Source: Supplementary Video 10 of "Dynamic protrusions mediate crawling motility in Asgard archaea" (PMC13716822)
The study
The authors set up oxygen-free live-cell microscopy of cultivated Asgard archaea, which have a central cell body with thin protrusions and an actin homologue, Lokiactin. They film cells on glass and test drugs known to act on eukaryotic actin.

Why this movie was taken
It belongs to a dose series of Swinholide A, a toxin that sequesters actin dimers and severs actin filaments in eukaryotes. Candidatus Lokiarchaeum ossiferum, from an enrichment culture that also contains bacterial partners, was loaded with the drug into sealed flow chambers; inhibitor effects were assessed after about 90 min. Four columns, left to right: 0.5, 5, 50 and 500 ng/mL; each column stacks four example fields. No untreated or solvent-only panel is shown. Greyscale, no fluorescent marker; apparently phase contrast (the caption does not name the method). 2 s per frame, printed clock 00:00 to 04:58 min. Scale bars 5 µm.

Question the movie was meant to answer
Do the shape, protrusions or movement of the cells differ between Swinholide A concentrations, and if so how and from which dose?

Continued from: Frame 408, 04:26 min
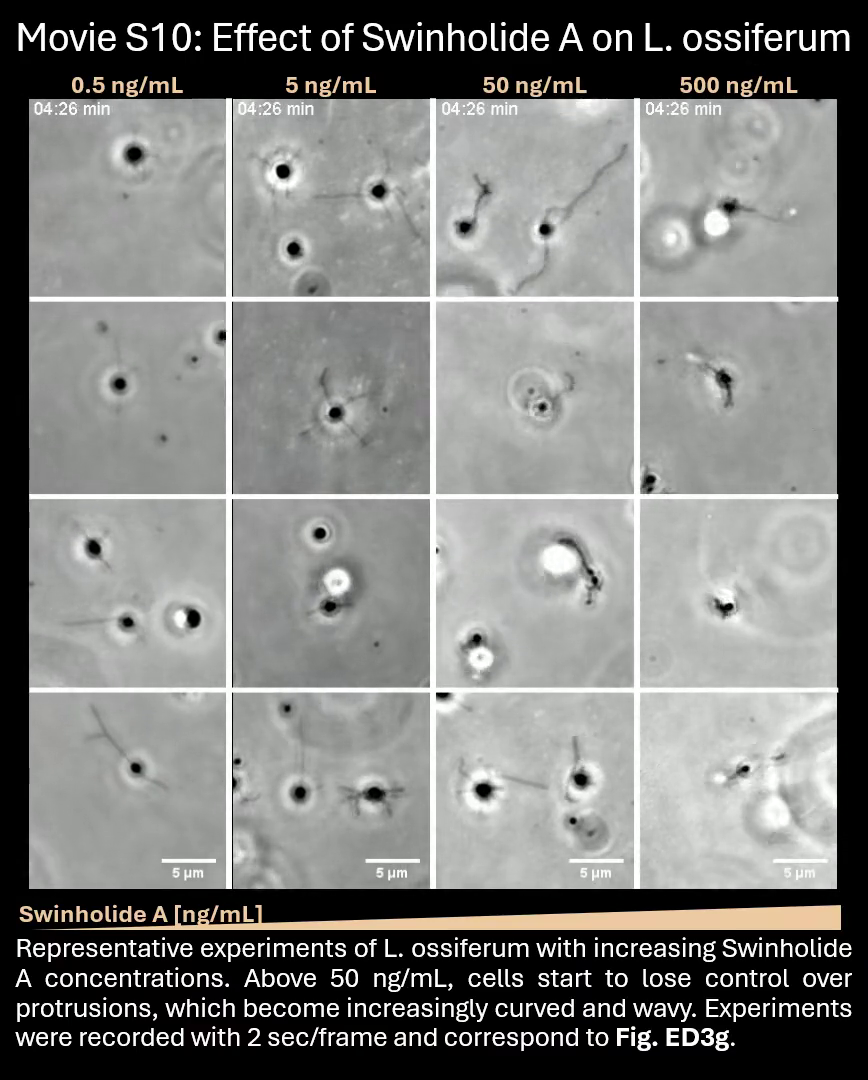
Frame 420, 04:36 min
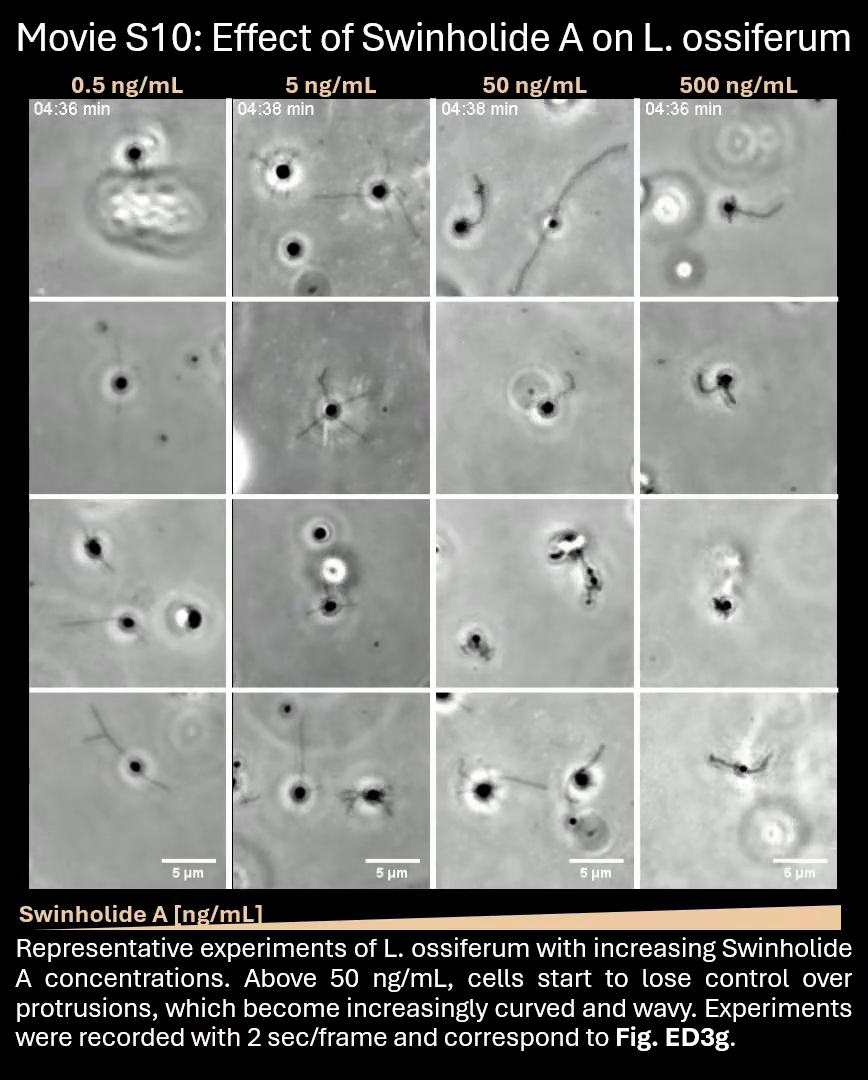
At 500 ng/mL, a cell bends its arm much faster than growth could explain. In the second field, a wavy arm first extends nearly straight to one side, then curls into a C within about 2 s while the body barely moves. Flexing of a slack protrusion fits this best, though tilt may add to it. In the bottom field, blurred arms come into focus as two curved arms on opposite sides of the body, so the earlier blur was lifting, not loss.

At 50 ng/mL, the long-armed cell briefly shows its short hooked protrusion again, then its body shifts about 1 µm and its arms draw into a taut line, tips in place. Its neighbour's kinked arm bows into an arc. The third-field arm still moves with its tethered object while its inner end holds.

At 0.5 ng/mL, a large suspended aggregate passes the top-field cell without displacing it, so that body is probably attached. The bottom 0.5 ng/mL and radiating 5 ng/mL cells keep mostly straight arms, consistent with Lokiactin support weakening at higher doses.

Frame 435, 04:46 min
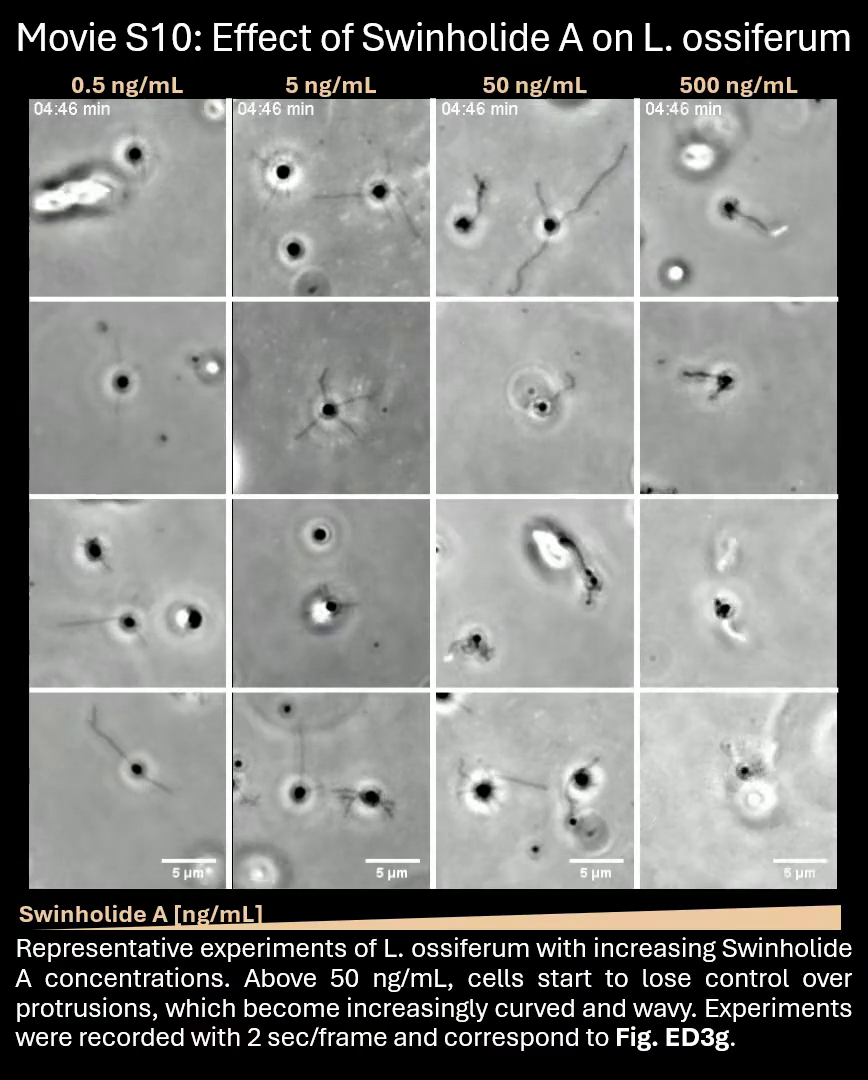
At 500 ng/mL, cells keep lifting and unbending protrusions they cannot hold in place. The second-field cell's C-shaped arm opens within about 2 s into a nearly straight one and then stays roughly extended, so the curl was reversible, as in a slack arm pushed by thermal or fluid forces. The top-field arm leaves focus and returns twice, ending with its tip defocused, so lifting explains its apparent shortening better than retraction. The bottom-field arms defocus as a suspended body arrives.

At 50 ng/mL, the long-armed cell's taut arms become wavy again with tips in place, and its third protrusion shows about 4 µm long and fairly straight, so it is not always hooked. The third-field arm straightens toward its tethered object while the inner end holds. The bottom right cell's upright arm leans to one side but persists.

At 5 ng/mL, the circling object crosses the cell body but stays close, consistent with tethering. The 0.5 ng/mL body stays put as the aggregate departs. In the bottom 0.5 ng/mL field, the outer arm, after holding a straight side branch for minutes, shifts within about 2 s into a zigzag, so low-dose arms can also rearrange abruptly. Most still stay straight, again fitting graded loss of Lokiactin support.

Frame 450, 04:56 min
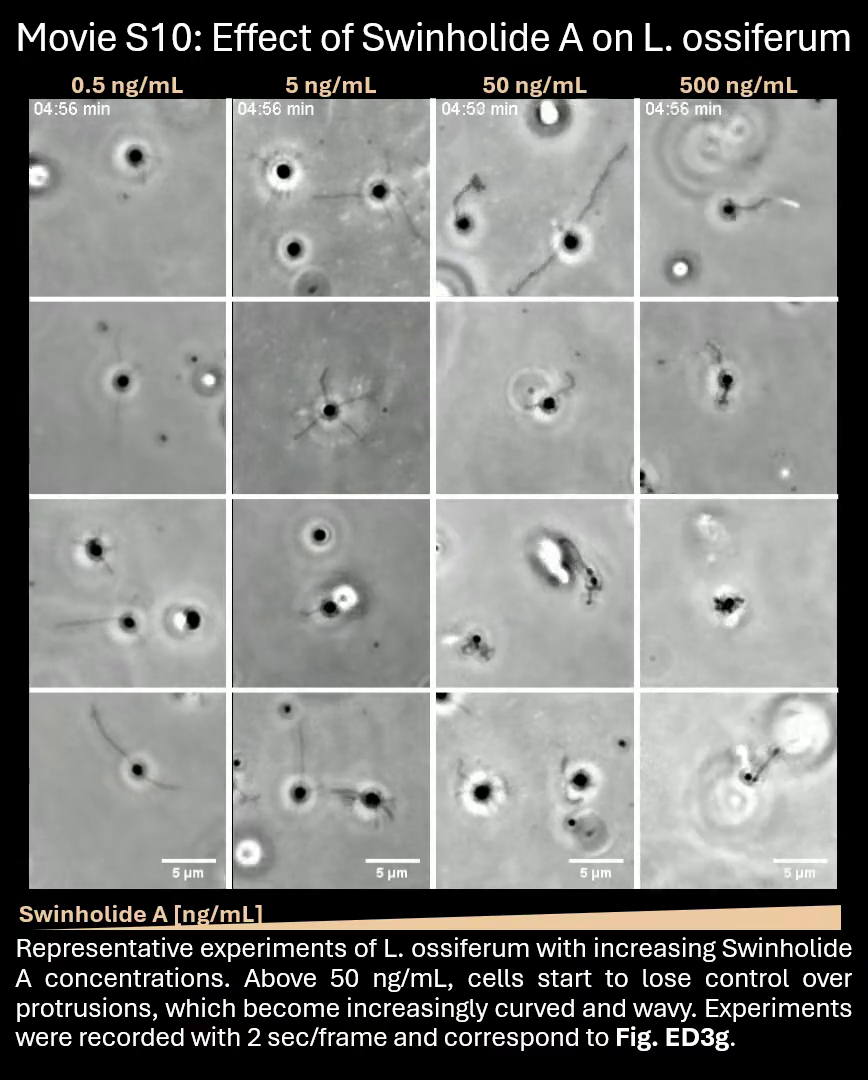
At 50 ng/mL, a cell loses a protrusion it had held nearly straight since the start. In the bottom field, the left-hand cell's sideways arm, about 6 µm from the body, drops to about 4 µm within 2 s near 04:50 and then curls up against the body. A small suspended body drifts in beside the tip just before, so it may have dislodged it; recoil of a freed, slack arm fits such speed better than steady retraction, though lifting could add to it. A straight arm at this dose can therefore owe its shape to a held tip. The long-armed cell's body slides about 2.5 µm and its arms pull taut, tips in place; the third-field arm still bends with its tethered object.

At 500 ng/mL, the cells still redirect and refold protrusions around nearly stationary bodies. The top-field arm swings through a J-shaped bend and settles sideways, slightly wavy with its tip lifted. The second-field cell's sideways arm gives way to arms above and below the body, and the third-field curved arm ends as a crumpled cluster, probably folded or tilted. The bottom-field cell briefly shows two fairly straight arms in a V.

The radiating 5 ng/mL cell holds its layout, while the bottom 0.5 ng/mL arm relaxes from its zigzag to a smooth bow. Weakened Lokiactin support fits the graded loss of shape control but was not imaged, and attachment differences remain an alternative.

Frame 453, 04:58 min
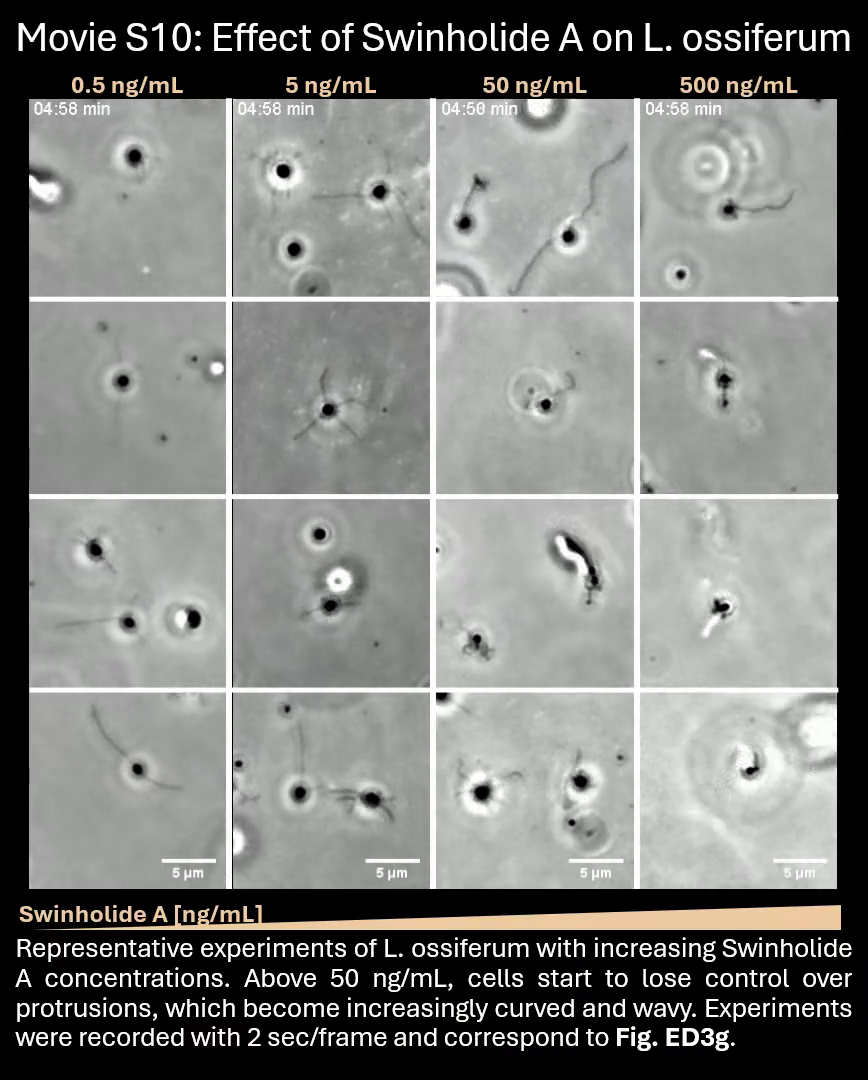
At 50 ng/mL, slack protrusions still change shape in a single 2 s step. The long-armed cell's upper arm goes from taut to a pronounced S while its body shifts slightly and both tips stay put. Its neighbour's bowed arm straightens toward its fixed, crumpled end. In the bottom field, the arm that had coiled against the left-hand cell reappears as a short hook, so it was folded up at least in part rather than wholly retracted.

At 500 ng/mL, the top-field cell's lifted tip returns to focus, showing a wavy arm with an upturned end. The third-field cluster opens to show a defocused arm, supporting folding or tilt over retraction. The bottom-field V collapses to a short hook, probably by lifting or folding.

The bottom 0.5 ng/mL and radiating 5 ng/mL cells keep their layouts. Overall, protrusions at 0.5 and 5 ng/mL are mostly straight and change by growth, branching and retraction; loss of shape control is already visible in some cells at 50 ng/mL, and at 500 ng/mL arms mostly swing and bend. Weakened Lokiactin support is the likely cause, but filaments were not imaged, and attachment differences remain possible without an untreated panel.

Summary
*L. ossiferum* cells extend thin protrusions through which Lokiactin filaments run, probably as a scaffold (PMC9834061). Swinholide A, which severs actin filaments in eukaryotes, probably weakens that support. The cells had likely been in drug for about 90 min, so the movie shows a maintained state rather than the onset.

At 0.5 and 5 ng/mL, cells remodel mostly straight protrusions. At 5 ng/mL, two arms shorten within seconds (from 00:16), one new arm reaches a neighbour (by 01:08) and is lost by 04:26, and the radiating cell withdraws one arm and grows another. At 0.5 ng/mL, one arm grows steadily from about 3 to 7 µm (02:28–04:58, about 0.025 µm/s) and another gains a side branch. At 50 ng/mL, cells vary. The long-armed cell's protrusions alternate between wavy and taut while their tips stay put (02:08, 02:34, 04:58), a ring of arm opens in seconds (01:56), a hook fixed for minutes straightens (by 04:02), and a straight arm collapses near 04:50. At 500 ng/mL, protrusions swing, curl, straighten and lift from focus around bodies that mostly stay near one place; none clearly grows or retracts progressively. Such quick reversals fit slack protrusions pushed by thermal or fluid forces. One tonal jump near 02:08 was a video fault.

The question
Partly answered. Protrusion shape and control differ with dose. Over 2 s, the pattern of protrusions around a body stays similar in four low-dose cells clear of passing objects (correlation about 0.8–0.9), varies between cells at 50 ng/mL (0.3–1.0) and is mostly lost at 500 ng/mL (0.25–0.35), where defocus contributes. Untreated cells in another movie of the study also grow, branch and retract straight protrusions, so the low doses resemble them. The on-screen caption puts the change "above 50 ng/mL"; I see it already at 50, but not in every cell. Protrusions persist at every dose, and body movement does not separate doses reliably.

Four selected fields per dose, no solvent-only or untreated panel here, uneven attachment and tilt out of focus prevent a firm threshold. Lokiactin was not imaged, so the mechanism remains inferred.

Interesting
1. At 50 ng/mL, the long-armed cell's protrusion tips, about 17 µm apart, stay put while its body moves up to 2.5 µm, whereas the bottom left cell's straight arm collapses and curls within seconds (04:48–04:54). Adhesion near the tips may keep slack shafts straight. The anchoring is clear; its Lokiactin independence, and that the collapsing tip let go, are guesses. Test: trace arms and compare tip detachment and recoil, with and without drug.

2. At 50 ng/mL, a wavy object, perhaps a bacterial partner, stays with a protrusion from about 03:26 to the end, and the arm's outer part follows it. Protrusions may hold partners. Confidence is moderate for a tether and low for the object's identity. Test: species-specific labelling, optical-tweezer pulling and contact times without drug.

3. At 500 ng/mL, protrusions bend freely, yet those that vanish often return within seconds, with no clear lasting retraction or growth, unlike at 0.5 and 5 ng/mL. Membrane or another scaffold may maintain them while Lokiactin-dependent extension and withdrawal are blocked. Confidence is moderate for persistence and low for the cause. Test: electron cryotomography of treated protrusions, and lengths followed in 3D from drug addition through washout.

